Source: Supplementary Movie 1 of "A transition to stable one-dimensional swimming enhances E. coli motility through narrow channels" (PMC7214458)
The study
The authors use two-photon polymerization to build a three-dimensional SU-8 structure on a coverglass that guides single bacteria through a series of microtunnels, and track each cell to test how confinement affects its swimming. The cells are a smooth-swimming (non-tumbling) E. coli strain, HCB437, in motility buffer with glucose.

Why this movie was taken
It shows the basic experiment with a cell in the structure. Funneling walls (upper left) lead to the widest tunnel. Eight square-profile tunnels, each 40 µm long and spaced 15 µm apart, are joined by turning sections, with mean widths falling from 3.94 µm (left) to 1.42 µm (right). The cell body expresses the red fluorescent protein mRFP1, apparently displayed in green; flagella are not labelled. The grey background is a bright-field view of the structure. The dashed line and text were added by the authors. Imaging was at 50 frames per second; playback speed is not stated, and no clock or scale bar is visible.

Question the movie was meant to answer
How does a swimming cell move, and where does it sit across the tunnel, in tunnels of different width?

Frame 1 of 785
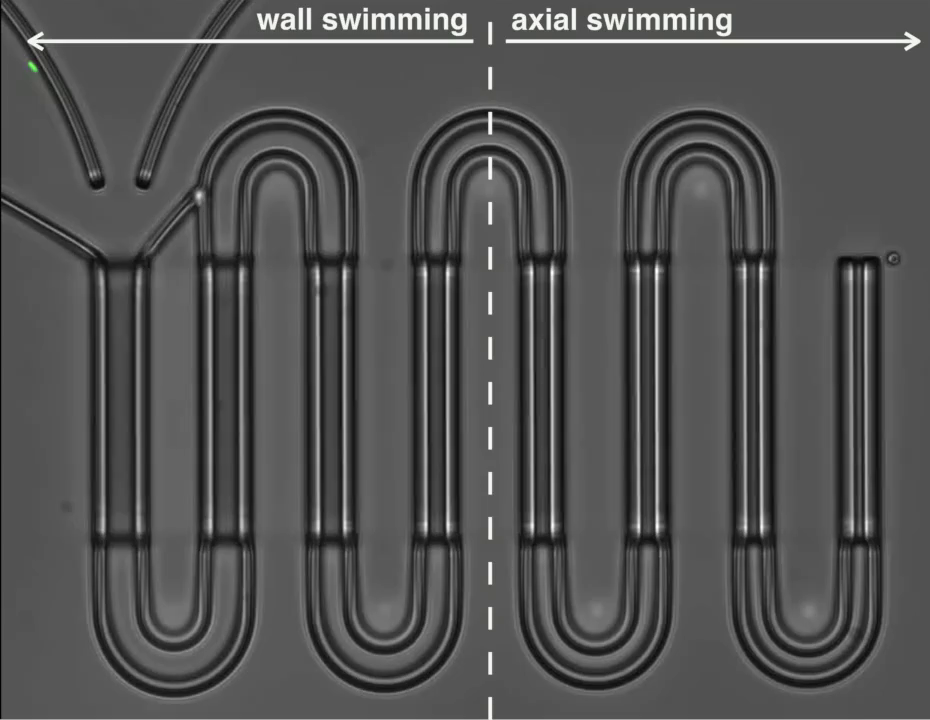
The system is a single swimming E. coli, propelled by rotary motors that draw on the proton-motive force; glucose in the buffer helps sustain it. In other work, left-handed flagellar filaments turning counterclockwise gather into a bundle behind the cell, while the body counter-rotates to balance the torque. HCB437 lacks the chemotaxis signalling that would reverse its motors, so it should run without tumbling, and changes in its path should mostly reflect its surroundings. Near one flat surface, such pusher swimmers typically align with it, linger there and curve, through hydrodynamic and contact interactions. The tunnels test what happens as opposing walls close in on a body a little under 1 µm wide, leaving less and less room to sit against one side. The authors' labels predict a switch from wall to axial swimming midway through the series; nothing here tests that yet.

At this moment the cell is still outside the tunnels. The mRFP1-labelled body, a short rod, lies beside the left funnel wall with its long axis roughly along it, consistent with surface-guided swimming toward the entrance. One frame cannot show its speed or direction, and the flagella are unlabelled. No labelled cell is visible in any of the eight tunnels.

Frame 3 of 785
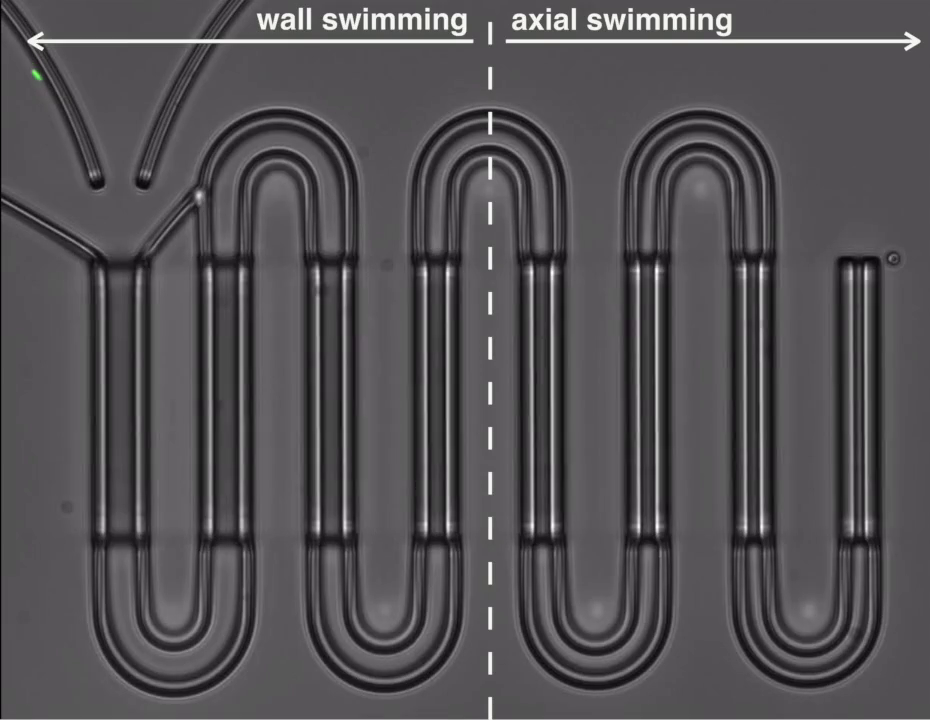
The cell is actively swimming toward the tunnel entrance, which the first frame alone could not show. Its mRFP1-labelled body has moved about 1.3 µm down the outer side of the left funnel wall, roughly two-thirds of a body length, keeping close to the wall and only slightly oblique to it. Scaled by the 40 µm tunnels, and if no recorded frames were skipped, that is about 33 µm/s, typical of a vigorously swimming E. coli. A directed step this large in about 0.04 s far exceeds what Brownian motion would produce, so flagellar thrust is the likely cause, although background flow cannot be excluded from one cell. Keeping alongside the wall fits the surface guidance described earlier, but such a short track cannot distinguish hydrodynamic attraction from steric alignment, or from a cell that simply happens to be heading this way. The cell has yet to enter a tunnel, so confinement remains untested.

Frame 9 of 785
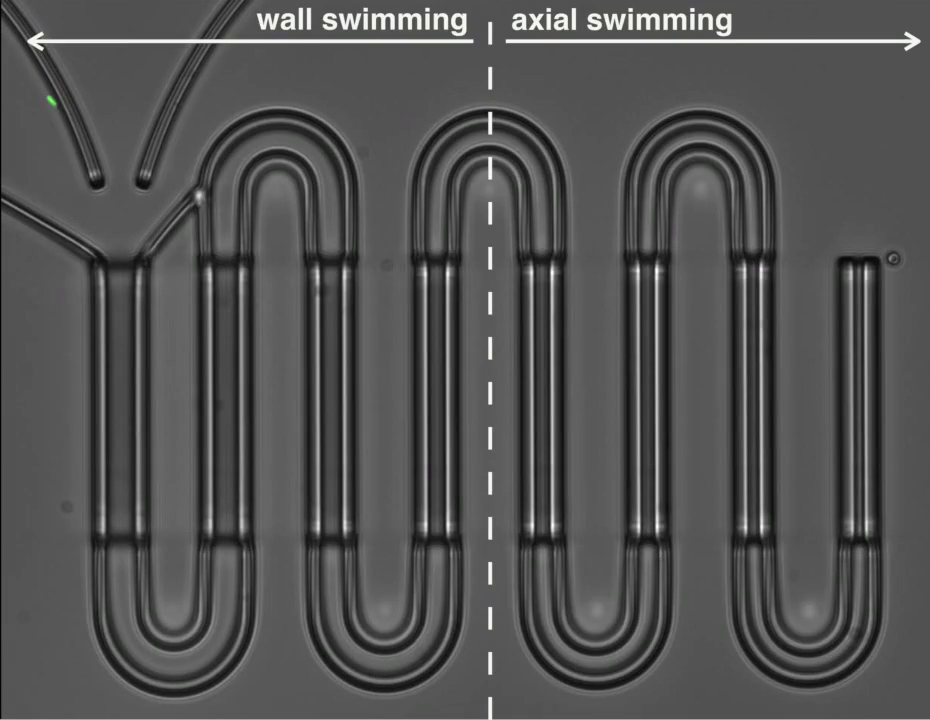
The cell keeps running smoothly down the outer side of the funnel wall, with no reversal or reorientation, as expected for steady flagellar thrust in a non-tumbling strain. Its mRFP1-labelled body has advanced about 4 µm, roughly two body lengths, and is now just over halfway along the visible stretch of wall. That averages about 35 µm/s at the stated frame rate. Taken every second frame, its pace is even, between about 32 and 40 µm/s, so nothing suggests a change in motor output.

The body stays close to the wall but is tilted, with its front end pointing toward it by roughly 10–20° in each of these frames. In other work, surface-guided *E. coli* often swim nose-in, with thrust pressing the cell against the surface. Here the wall also bends gently into the cell's path, so contact probably helps steer it. The tilt could include some wobble, as the body counter-rotates against an off-axis bundle, but it never swings away from the wall in this short stretch. The cell has not yet reached a tunnel.

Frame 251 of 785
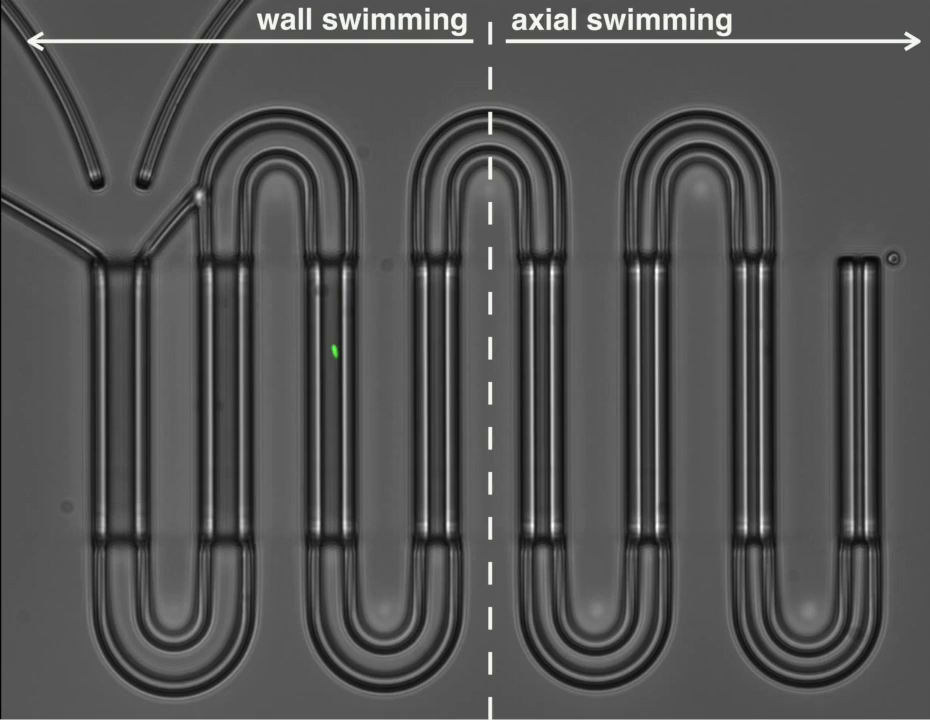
The cell is swimming through the wider tunnels as a wall follower, but it was first stopped at the funnel. Leaving the tip of the guide wall, it crossed the gap at 50–60 µm/s, ran nose-first into the opposite funnel wall and stayed almost motionless for about 0.2 s. Its body looked shorter there, so it may have pitched up or down. The nose then swung by about 60° and slid into the entrance. A non-tumbling cell cannot rely on tumbles to back off, so thrust against the sloping wall, helped by body rotation, probably turned it.

It has since passed down the first tunnel, up the second and about a third of the way down the third. Its mRFP1-labelled body holds a steady lateral position near one side wall, about 1.0, 0.8 and 0.55 µm off the axis in turn, with its leading end tilted 10–12° toward that wall. This persistence makes a nose-in wall posture likelier than wobble alone, although the tilt also fluctuates by a few degrees.

In both turns the body runs near the outer, concave wall. It probably leaves the convex inner wall as that curves away, swims into the outer one and is steered along it, so it emerges following the opposite wall from the one it entered along.

Speed at the nominal frame rate is about 42 µm/s in the first tunnel and 50 in the second and so far in the third, against about 42 in the bends, without a reversal. Opposite headings in neighbouring tunnels rule out uniform drift, though not flow along the channel.

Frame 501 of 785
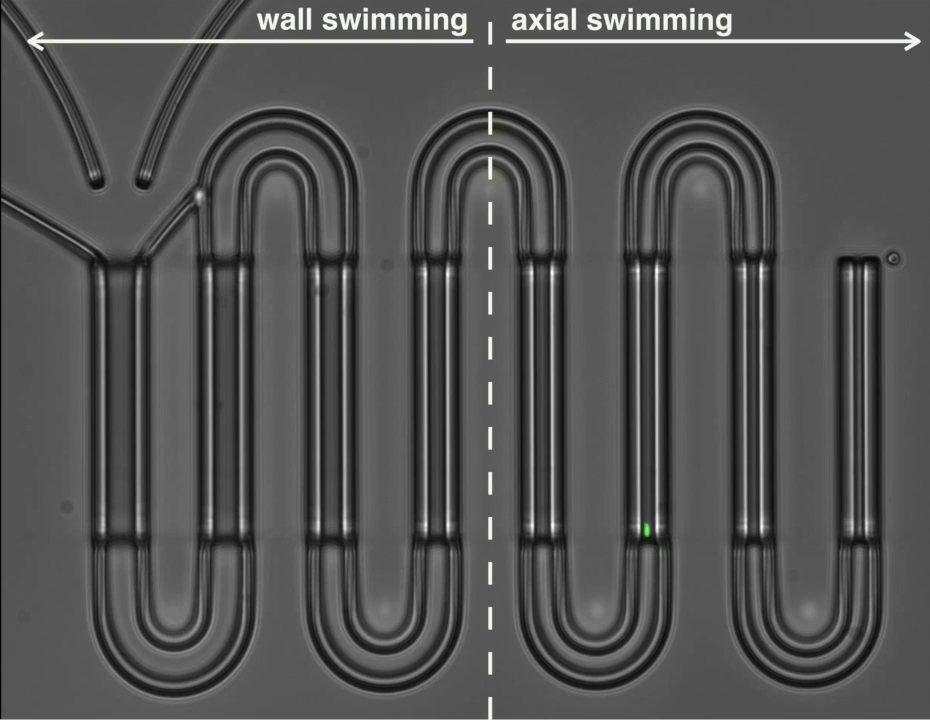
The cell has crossed from wall following to axial swimming, and the change falls between the fourth and fifth tunnels, as the authors' labels indicate. It followed the same side wall down the rest of the third tunnel. It then entered the fourth on its outer-wall side, crossed the midline within about 7 µm and settled about 0.4 µm beyond it, with its nose tilted about 8° toward that nearer wall all the way up. If the widths step down evenly, its centre stayed about 1 µm from the nearer wall in all four tunnels, so the axis effectively moved toward the cell.

In the fifth tunnel the wall posture is gone: after emerging from the turn along its outer wall, the body moves to within about 0.1 µm of the axis and lies within a few degrees of it. It has repeated this at the mouth of the sixth, becoming centred and parallel within about one body length.

A 2 µm body could still tilt freely in a fifth tunnel near 2.5 µm wide, so contact of the body with both side walls is unlikely to explain the centring. Walls probably act on the much longer body-plus-bundle, through hydrodynamic forces, contact with the filaments, or both.

The cell is also faster: about 52–57 µm/s in the third and fourth tunnels and 63 in the fifth, against about 40 in the bends, where it runs against the outer wall. Other work also reports *E. coli* swimming faster in narrower channels, until still tighter ones slow it [PMC8092623].

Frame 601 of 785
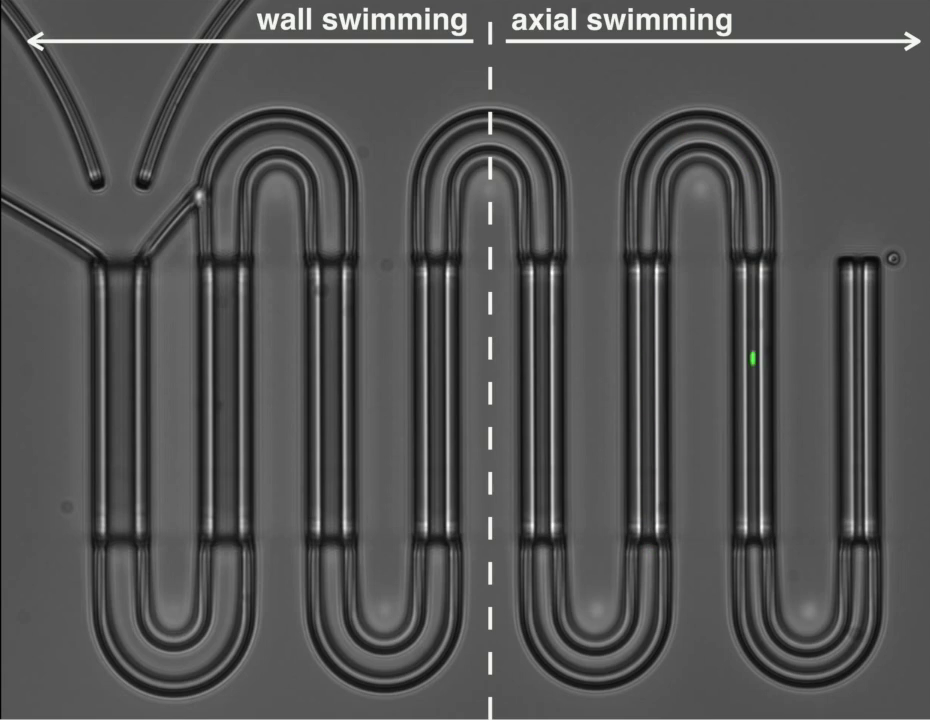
The cell is now swimming along the axis, and the tunnels themselves seem to hold it there. Along the whole sixth tunnel its mRFP1-labelled body stays within about 0.1 µm of the midline and within a few degrees of parallel, so the alignment near the entrance was not just momentary. The next turn draws it about 0.5 µm toward the outer wall and tilts it by 10–15°, with its leading end pointing that way as it leaves. At the mouth of the seventh tunnel it swings back onto the midline and is parallel within about 2–3 µm, little more than a body length, and it remains so 14 µm in.

Such fast recovery suggests that opposing walls correct the tilt, either by limiting how far the body and trailing bundle can swing or through hydrodynamic forces from both sides. The cell's path cannot separate the two.

Confinement has not stalled it: at the nominal frame rate it swims at about 58 µm/s in the sixth tunnel, falls to about 38 in the turn and returns to about 51 in the seventh. The turn therefore costs more speed than either straight. The smaller drop from the fifth through the sixth to the seventh tunnel could be the first sign of extra drag from closer walls.

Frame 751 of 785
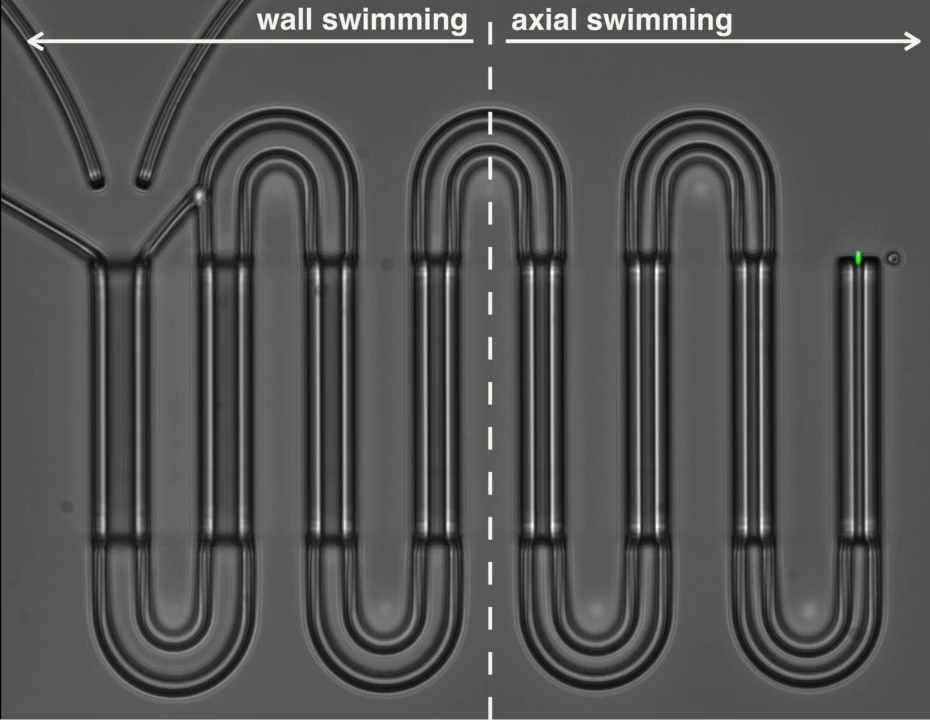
The cell completes the series by swimming along the axis, but the tightest tunnel costs it speed. Its mRFP1-labelled body stays centred and parallel down the rest of the seventh tunnel, then runs near the outer wall in the last turn. It enters the eighth tunnel slightly tilted, realigns almost at once, and then stays within about 0.05 µm of the midline and 3° of the axis until it emerges straight from the open end. This repeated recovery strengthens the case for confinement correcting tilt.

At the nominal frame rate, speed is about 50 µm/s in the seventh tunnel and 36 in the turn. It drops as the cell enters the narrowest tunnel and stays near 27 µm/s along nearly its full length, neither recovering nor fading, so a steady load is likelier than a failing motor. With only about a quarter micrometre on each side, the body probably meets much greater translational and rotational drag; wall friction or a constrained bundle could add to it.

Speed rises to about 32 µm/s over the last few micrometres and to about 54 as the body clears the mouth. The unlabelled bundle, typically several micrometres long, should still be inside then, so drag on the body probably accounts for most of the slowing.

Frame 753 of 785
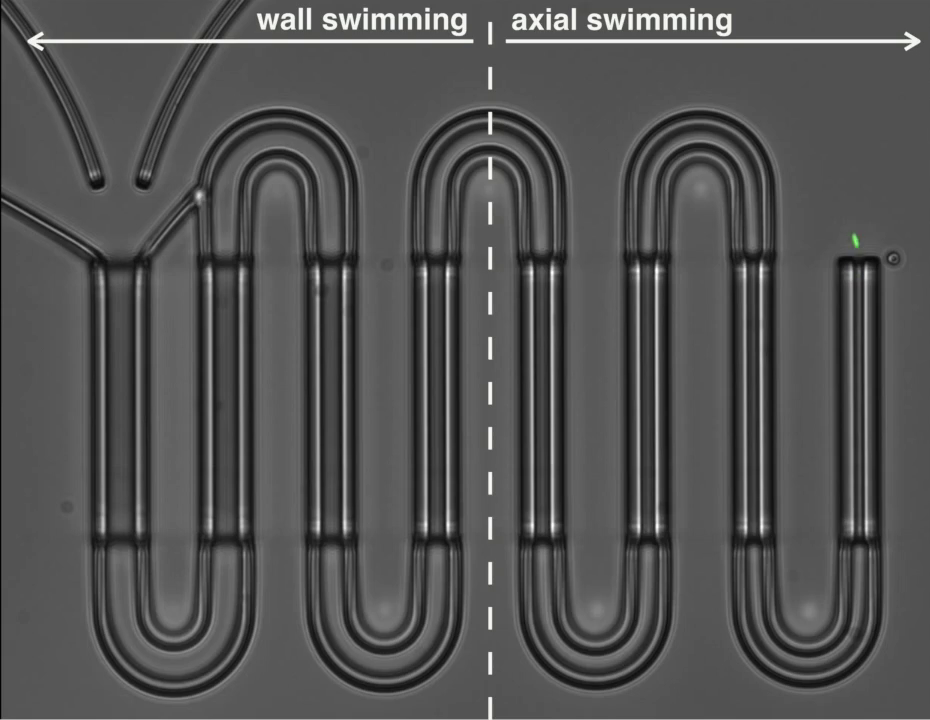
The cell swims free of the narrowest tunnel, and its body loses the strict axial alignment almost at once. The mRFP1-labelled rod, straight and centred in the mouth a moment ago, is now entirely outside, about 2.5 µm farther on, with its leading end swung about 17° toward the seventh tunnel.

Inside the tunnel it never tilted more than about 3°. Yet a body about 2 µm long and 0.9 µm wide could tilt roughly 25° in a 1.42 µm channel before touching both side walls, so simple contact of the body with those walls does not explain how straight it was held. The unlabelled flagella are typically several micrometres long, so part of the bundle is probably still inside. If so, a confined bundle alone does not keep the body straight either, which points to forces from nearby walls on the body itself. The freed body is probably wobbling as it counter-rotates, or beginning to turn; one tilted posture cannot distinguish them.

The step corresponds to about 60 µm/s at the nominal rate, more than twice the speed held inside. It continues the speeding up seen as the body cleared the mouth and fits release from the tunnel's drag, although a single short interval gives only a rough value.

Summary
The cell is a rod pushed by flagella, and this non-tumbling strain should run without motor reversals, so its surroundings largely set its path. Times assume 50 frames per second without skips. The mRFP1-labelled body swam down the funnel wall slightly nose-in, crossed to the opposite funnel wall, stalled there nose-first for about 0.2 s (0.75–0.9 s) and swung into the first tunnel at about 1 s. In the first four tunnels it followed a side wall, about 1.0, 0.8, 0.55 and 0.4 µm off the axis, nose tilted 8–12° toward that wall; turns steered it along their outer walls. From the fifth tunnel (about 8.5 s) it swam within about 0.1 µm of the axis and nearly parallel to it, recovering that posture within a body length or so after each later turn. Speed rose from 42 µm/s in the widest tunnel to 63 in the fifth, then fell to 58, 50 and, in the narrowest, 27; bends stayed near 36–42. It emerged at about 15 s, tilted about 17° almost at once, and swam off at about 52 µm/s on a curving path, its body swinging around its heading.

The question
The movie answers for one cell. It swims persistently through every width, off-centre and nose-in to a wall in the four widest tunnels, and on the axis and parallel to it in the four narrowest. The switch falls between the fourth and fifth tunnels, near 2.9 and 2.5 µm if the widths step evenly. Repeated realignment after turns argues against chance centring. However, this is one cell crossing the widths in one order. Height within the tunnel and flagella are unseen, so the movie cannot separate steric from hydrodynamic centring.

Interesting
First, speed was highest in the fifth tunnel, the first in which the cell swam axially. Other work reports *E. coli* speeding up in narrower channels and slowing in still narrower ones [PMC8092623]. Leaving the wall may remove drag or contact, while nearby walls give the bundle better grip. I am fairly confident of the pattern here, less of the cause; many cells should be tracked in both directions with body and bundle rotation measured.

Second, by nominal widths the body's centre stayed about 1 µm from the nearer wall in the first four tunnels, so its offset shrank as the walls closed in. Axial swimming may begin when the preferred distances from both walls meet near the midline. My confidence is moderate, because wall edges are blurred; finer width steps and imaging of height would test it.

Third, speed halved in the narrowest tunnel, stayed steady along it and recovered as the body, but probably not yet the bundle, came out. Drag on the body is the likely cause. The body also tilted only once it was out, though side-wall contact alone would have allowed about 25° inside. My confidence in these causes is low to moderate; high-speed imaging of labelled flagella would test them.

